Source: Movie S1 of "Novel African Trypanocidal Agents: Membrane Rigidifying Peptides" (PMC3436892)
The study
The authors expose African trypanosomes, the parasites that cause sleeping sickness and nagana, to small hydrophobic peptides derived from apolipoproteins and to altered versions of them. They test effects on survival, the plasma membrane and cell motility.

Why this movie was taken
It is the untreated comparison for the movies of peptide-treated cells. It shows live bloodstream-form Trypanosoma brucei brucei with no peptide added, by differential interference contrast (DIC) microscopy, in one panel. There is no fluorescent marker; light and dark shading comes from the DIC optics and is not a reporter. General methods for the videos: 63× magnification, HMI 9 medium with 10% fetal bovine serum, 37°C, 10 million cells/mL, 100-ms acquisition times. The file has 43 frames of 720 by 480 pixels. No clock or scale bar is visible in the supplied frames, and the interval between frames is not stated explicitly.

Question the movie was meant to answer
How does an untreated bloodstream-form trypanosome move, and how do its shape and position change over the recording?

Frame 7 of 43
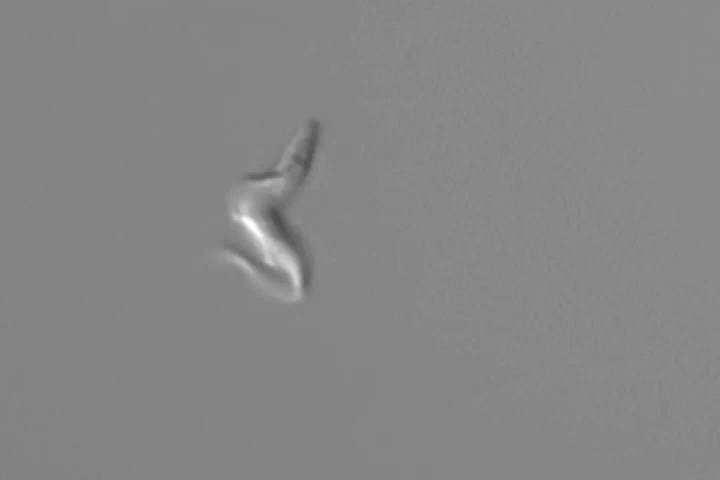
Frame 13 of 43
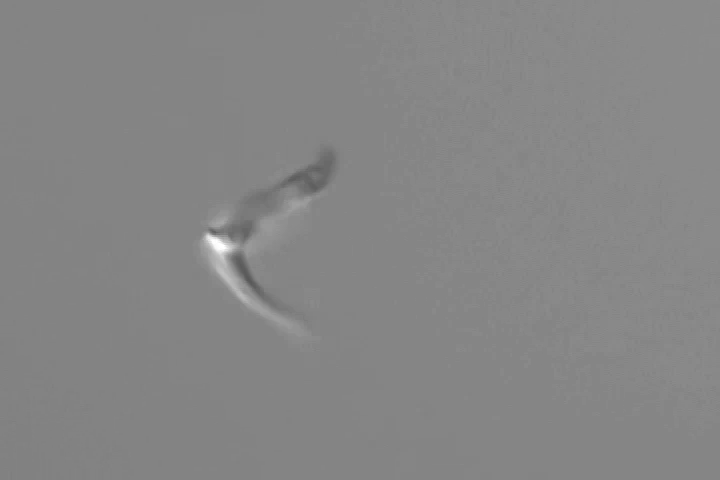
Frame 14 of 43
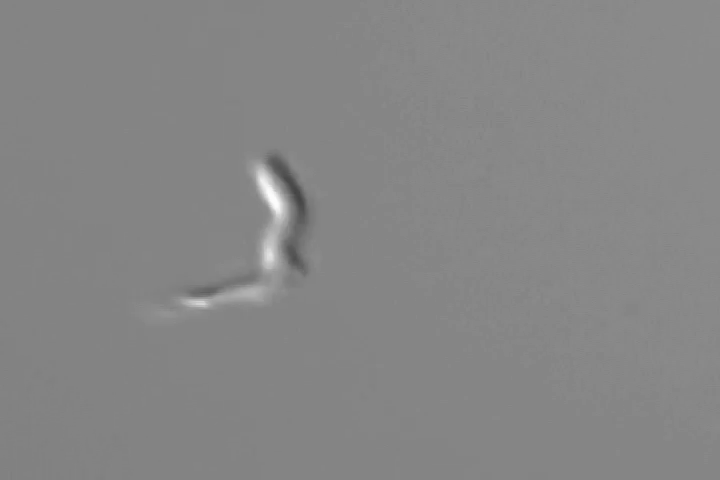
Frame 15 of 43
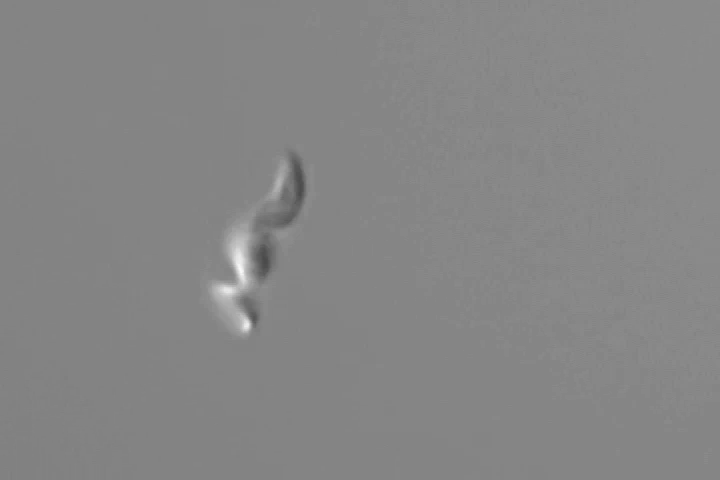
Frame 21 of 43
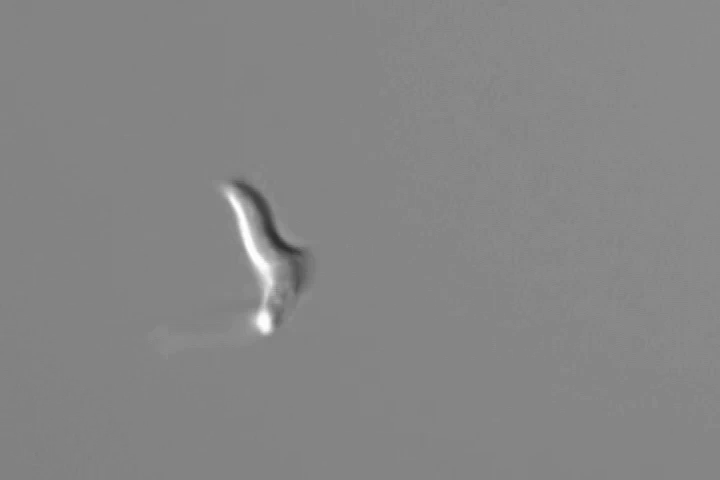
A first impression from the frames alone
Segments fade in one in-plane direction, so much of the apparent rolling or defocus may be orientation-dependent DIC contrast. Seen: segments lying along one diagonal are repeatedly dim or interrupted (posterior in 11, 13, 22, 35, 38; middle in 39; anterior in 28 and 37). Segments lying across that diagonal are crisp and strongly shaded (posterior in 14, 21, 32, 34, 37; anterior arm in 38). Established: DIC shows optical gradients along its shear direction, so the long edges of a rod parallel to shear lose contrast. Inference: many dimmings that the notes put down to twisting through depth may only report in-plane orientation. This weakens the movie's evidence for rolling, though real blur in frames 4, 5 and 27 still suggests some depth change. It also offers a simpler reason for the vanishing middle in frame 39 and the interrupted anterior in frame 37.

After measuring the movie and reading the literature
Directional microscope shading hides parts of a trypanosome
In this movie of one swimming parasite, the thick rear part looks strong or faint mainly according to its angle to a fixed diagonal of the picture, as the microscope's directional shading predicts, so its fading alone is not evidence of rolling, although the thin front end and a few blurred frames do not fit.

Two tests are missing. The optical axis could not be measured from anything but the cell, because debris gave inconsistent directions, and depth was not recorded. What follows concerns one untreated cell.

A trypanosome is a bent rod, and DIC does not show a rod equally from all sides. The first reader proposed that many fading segments reflect the angle at which they lie rather than a roll through depth. For the thick rear part this is well supported; for the thin front end it is not.

I traced the cell in all 43 frames. In the posterior, the difference between bright and dark flanks follows one cosine of body angle, with its axis at 47.8 degrees (R2 0.91). Of 20 frames within 20 degrees of that axis, 18 have below-median contrast; of 11 frames at least 45 degrees away, all 11 are above it. The shading reverses across the axis, and a fit to the other frames predicts its sign in 41 of 43. Rolling or defocus would not do that. The middle behaves similarly, with 10 of 11 and 12 of 14.

Fading and blur are partly separate. Sixteen of 20 near-axis posteriors keep fine detail, but frames 4, 5, 9 and 41 do not, and fine detail is lower near the axis overall. Integrating along the axis restores, by eye, several faint posteriors.

"Every body segment" is too wide. Of 23 anteriors at favourable angles, only 12 are above median contrast, which is chance. Thinness, movement during the 100-ms exposure and depth remain possible there, and tracing is poor. Frame 37's interrupted anterior mostly fits orientation. Frame 39's missing middle does not fit orientation alone: it is hazier than other such gaps and stays missing after integration.

The three peptide movies show a similar signed axis, though S2 differs by more than its error; S4 has the same axis with bright and dark exchanged, which points to the instrument. The fading repeats in only 4 of 9 tests there.

The source paper scores motility by eye and infers nothing from fading. The effect is known optics: PMC3734120 says DIC has no contrast perpendicular to shear, as does PMC10097662. Rotation was measured with fast phase contrast in PMC5308837.

This is a caution about reading depth from this movie, with no new biology. Short exposures in several focal planes would separate roll from angle.

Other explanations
1. Rolling or depth is the main cause of posterior fading (about 4%). For: rotation is established in procyclic T. brucei (PMC5308837), 4 of 20 near-axis posteriors look blurred, and fine detail is lower near the axis. Against: it does not predict sign reversal at a fixed image axis (41 of 43 frames predicted), and 16 of 20 keep fine detail above the cut.
2. Thinness, defocus or motion blur dominates the anterior (about 75%). For: 11 of 23 anteriors at favourable angles are below median, and unsigned R2 is 0.03. Against: the sign still follows the axis in 36 of 43, 5 of 8 near-axis anteriors are below median, and tracing error alone could hide a dependence.
3. The cell happens to tilt in depth whenever it lies near 48 deg (about 2%, may add to DIC). For: one cell only, depth unmeasured. Against: the sign reversal, and S4's shared axis with reversed polarity.
4. Compression or display scaling (under 1%). For: blocky compression is visible. Against: low background HF (0.41) and a signed cosine.

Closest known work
PMC3734120 (opened at passages), the nearest: DIC of bacteria shows contrast along the shear vector and none perpendicular to it; shear of about 48 deg is estimated in its example and the image reconstructed. Same effect and remedy; differs in using bacteria, not a swimming trypanosome.
PMC10097662 (opened at passages): conventional DIC creates contrast along shear and lacks it orthogonally. Same optics, no trypanosome.
PMC5308837 (opened at passages): rotation of swimming T. brucei from 200-Hz phase contrast, 5-ms exposure. A better test of rolling; different optics and life stage.
PMC6737910 (not opened, abstract opening): 3D trypanosome flagellar movement by multifocal fluorescence.
Left as new: only the measurement on this movie.

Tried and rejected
Debris as an independent measure of shear failed. Power-spectrum anisotropy (20-40 deg in S1) depends on how the cell lies and was not used. Skeletons in frames with crossing limbs (7-9, 29, 31, 33) are ambiguous. HF/LF as a focus score is confounded: it falls with distance from the axis in the posterior (rho -0.52) because strong edges raise LF, and absolute HF rises (+0.53), so neither is a clean depth measure. Anterior residual contrast falls with HF/LF (rho -0.55), which is against a simple blur account there, unless it is the same confound. Integration leaves streaks and was judged by eye. The frame interval is unknown, so no rolling rate was attempted.

